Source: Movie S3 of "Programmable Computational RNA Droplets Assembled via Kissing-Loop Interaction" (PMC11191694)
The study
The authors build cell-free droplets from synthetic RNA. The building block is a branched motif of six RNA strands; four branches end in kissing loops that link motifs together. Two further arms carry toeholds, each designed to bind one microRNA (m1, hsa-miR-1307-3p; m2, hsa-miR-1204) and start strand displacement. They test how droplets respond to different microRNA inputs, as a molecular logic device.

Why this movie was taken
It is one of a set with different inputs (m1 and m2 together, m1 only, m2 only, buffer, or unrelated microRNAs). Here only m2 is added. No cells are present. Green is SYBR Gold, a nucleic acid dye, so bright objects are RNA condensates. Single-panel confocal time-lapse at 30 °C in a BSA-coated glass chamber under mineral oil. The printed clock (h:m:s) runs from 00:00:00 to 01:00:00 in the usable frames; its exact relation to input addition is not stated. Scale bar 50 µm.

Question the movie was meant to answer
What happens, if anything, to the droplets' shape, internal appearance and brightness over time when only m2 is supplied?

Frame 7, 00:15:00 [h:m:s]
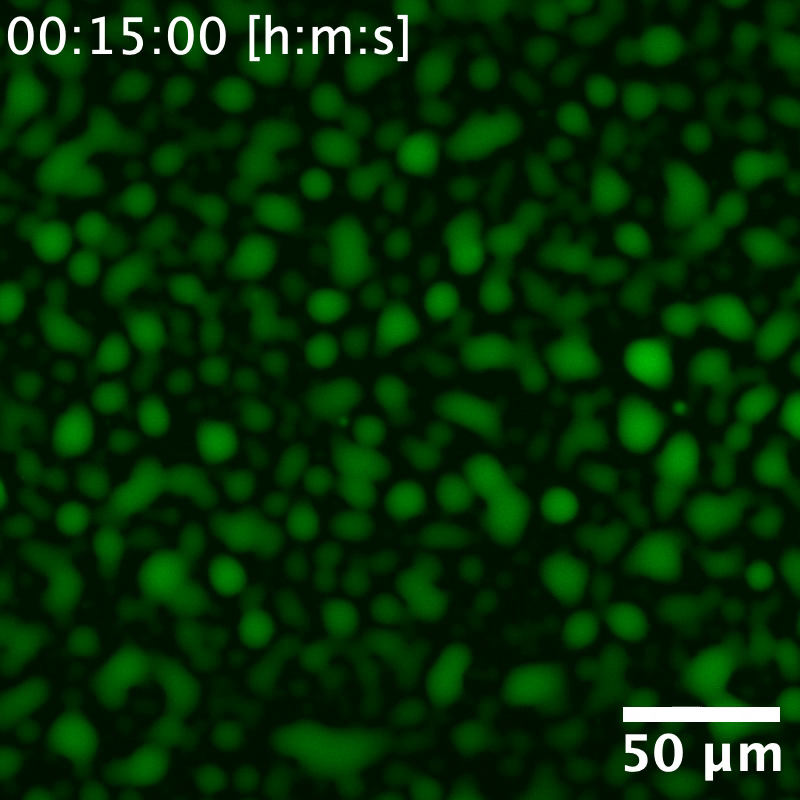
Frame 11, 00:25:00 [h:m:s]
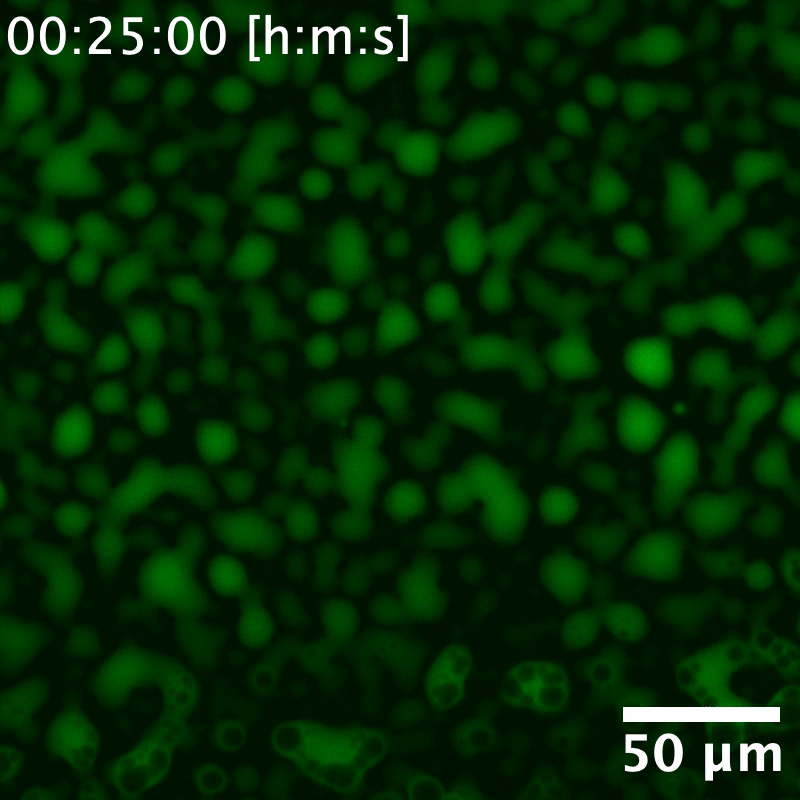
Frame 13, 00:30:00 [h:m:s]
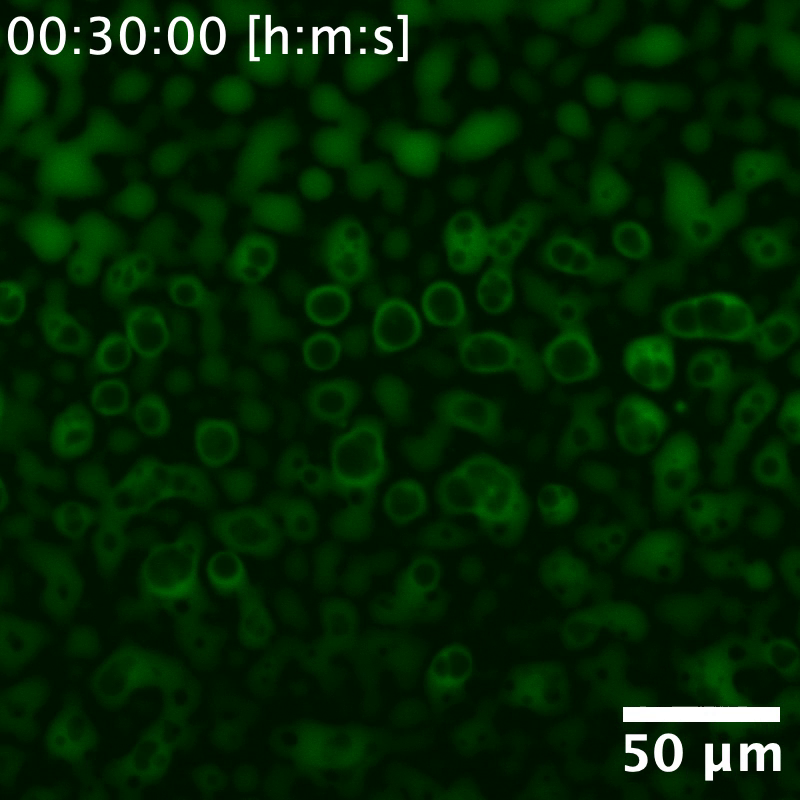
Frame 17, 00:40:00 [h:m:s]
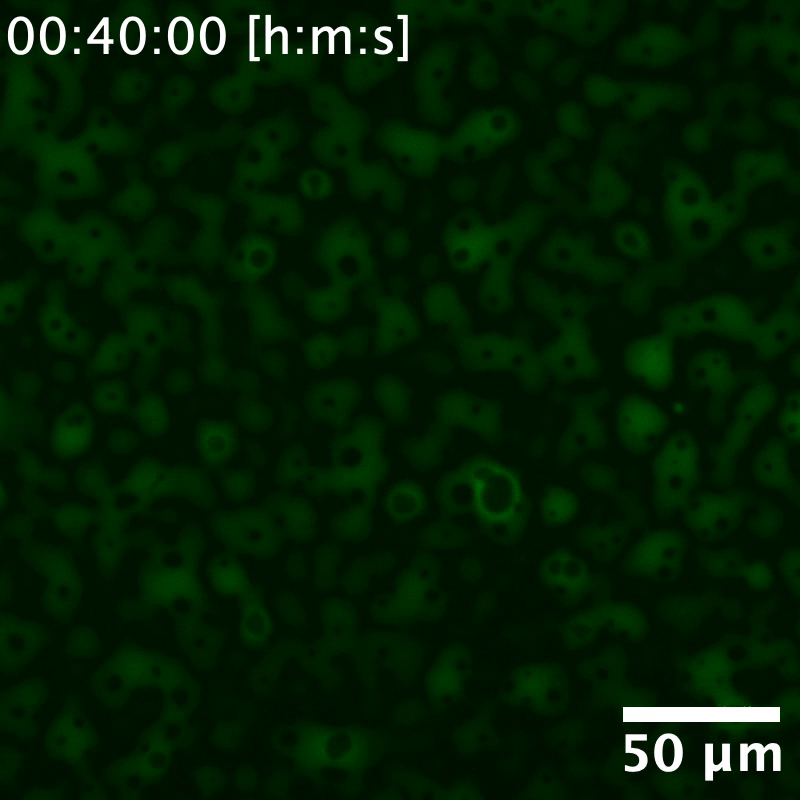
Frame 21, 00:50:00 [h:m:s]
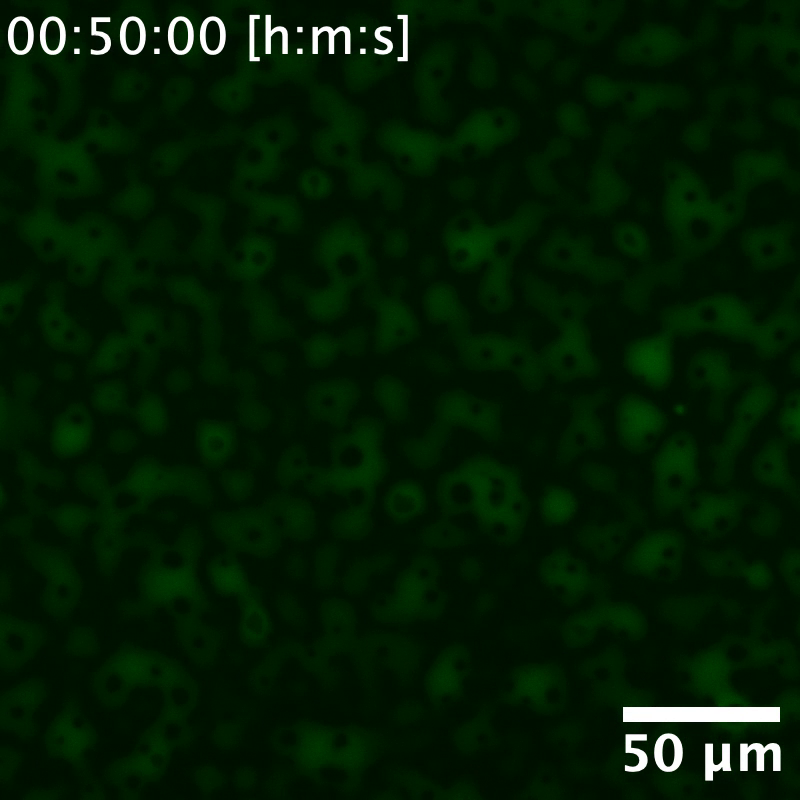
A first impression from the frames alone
One input alone triggers a travelling hollowing wave that reverses itself. Seen: droplets are smooth at 20 min and hollow at the lower edge by 25 min. By 30 min mid-field droplets are thin-rimmed or multi-vacuolated shells, and by 35 min the upper field is affected. Most bodies are continuous again by 40 min. Controls with buffer, m1 alone or unrelated microRNAs reportedly show no such wave. Inference: displacement of the m2 arm does not cut the network, yet it drives a transient passage between two condensed states. A droplet may demix while reacted and unreacted motifs coexist, then become uniform again, but less dense, once all motifs have reacted. Alternatives are a brief osmotic or salt gradient carried with the input, or trapped displaced strands that later escape. A reversible response to a partial input is not predicted by a simple AND-gate description.

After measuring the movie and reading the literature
One microRNA leaves lasting holes in RNA droplets
In one movie of RNA droplets given only one of their two target microRNAs, a front crosses the field, hollowing and dimming the droplets; the large hollows soon shrink, but 30 of 37 still contain a hole at one hour, so the change does not fully undo itself.

The missing tests come first: no labelled m2, no mutant m2, and a single m2-only field. The cause is therefore inferred, and the claimed reversal mostly fails.

RNA droplets given m2 alone stay smooth for 20 min on the printed clock. Then droplets turn into thin-walled or multi-holed bodies, starting at the lower edge. Cavities go from 0-1 to 20 at 25 min, 99 at 30 min and 139 at 35 min. The leading edge crosses about 133 µm between 25 and 30 min. Dimming of 167 sampled droplets follows the same direction, and drift is negligible. The travelling hollowing is real in this movie.

The large hollows shrink quickly but incompletely. A hole remains at 60 min in 30 of 37 large-cavity sites, and 104 of 126 cavities at 40 min still have a counterpart at 60 min, against 2% by chance. Against this, only 60 of the 99 cavities of 30 min have one, so recovery is partial. Artificially dimmed pre-front frames give one false hole. Droplets look continuous partly because they dim: signal falls 69% from 20 to 60 min, against 13-14% with m1 or unrelated RNAs and a 4% rise with buffer.

None of the three movies without m2 has a wave. The m1+m2 movie hollows and then dissolves. Yet hollowing is not peculiar to m2: the paper's Figure 4a shows ring-like droplets at 35 °C with no input, on the way to dispersal at 45 °C. The simplest reading is that m2, arriving unevenly, brings droplets at 30 °C near the same stability limit; solution opens inside them, and small vacuoles remain trapped. This is inference, close to the authors' flexibility-plus-osmosis account. Their structure prediction ranks m1 as the more disruptive single input, opposite to the movies.

The paper prints and explains the pores, and calls them transient. In passages read it does not describe the front. Its Figure S9c, one day after m2, shows many round holes that its text does not mention, though these cannot be matched to the movie's holes. Figure 6 shows m2-only condensate still forming a pellet.

Lasting vacuoles are known in mutant kissing-loop RNA droplets, enzyme-driven ones in DNA droplets, and invader fronts inside DNA condensates. What remains is small: 'transient' fits the large shells, but not the small holes they leave. It is an unreplicated refinement of a reported event.

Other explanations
1. Transient demixing of reacted and unreacted motifs, then uniform (first reader), 10-15%. For: the largest cavities occur only near the front, and 39 of 99 cavities of 30 min have no match at 60 min. Against: 104 of 126 cavities at 40 min still have one at 60 min. One dye cannot decide the filling.
2. Thermal weakening at 30 °C, 5-10% as sole cause. For: 35 °C alone hollows input-free droplets. Against: the other single-input and control movies at the nominally same 30 °C do not hollow. Heat should also equalise much faster than about 27 µm/min (established knowledge). As a joint factor (m2 lowers the stability limit) it is part of the best account.
3. Salt or osmotic pulse with the input, 5-8%. Against: buffer, m1 and m3+m4 show no wave. A fault of the m2 aliquot is not excluded.
4. Osmotic pressure of freed fragments, about 5-10%. Known for enzyme-cut DNA droplets. Against: here the displaced strand stays attached by design.
5. Focus, bleaching, display or dimming artefact, <2%: no drift, moving front, clean controls and clean dimmed controls. The 20-38% loss at 0-5 min, common to all five movies, was excluded.

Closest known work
Nearest: PMC11191694 (source; opened in passages). Same event, pores called transient, and the same hollow look on heating. Left over: the directed front and the lasting holes, both visible in its files but not discussed in what I read.
PMC13680278 (opened in passages): kissing-loop RNA droplets with vacuoles stable for days caused by mutant nanostars. Same: altered motifs, lasting vacuoles. Differs: mutation during transcription, no input strand or front.
PMC10275875 (opened in passages): osmotic vacuoles that grow and pop in enzyme-cut DNA droplets. Differs: repeated cycles, enzyme.
PMC12373509 (opened in passages): invader strand enters a DNA condensate as a sharp linear front with swelling and dimming. Differs: front inside one condensate; no vacuoles in passages read.
PMC10907372 (opened in passages): reversible dissolution by strand invasion; no hit for vacuoles.
PMC11583213 (opened in passages): reaction waves inside condensates without structural change.

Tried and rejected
Full reversal: rejected. My earlier persistence figure used a loose detector that also counted about 30 static gaps between droplets; it is replaced by the strict counts of a check (104 of 126). Persistence as a dim-image artefact: rejected by dimmed controls; m1 gave 4-5 false holes, m3+m4 0, buffer 5-6, with 3 of 37 sites hit by chance in buffer. Against persistence: 39 of 99 cavities at 30 min lack a match at 60 min. Drift or refocus: rejected. Late m1+m2 hole counts are void (text picked up in an empty field). Brightness comparison with the 3.5-h panel dropped, display scaling unknown. Later searches found no closer paper.

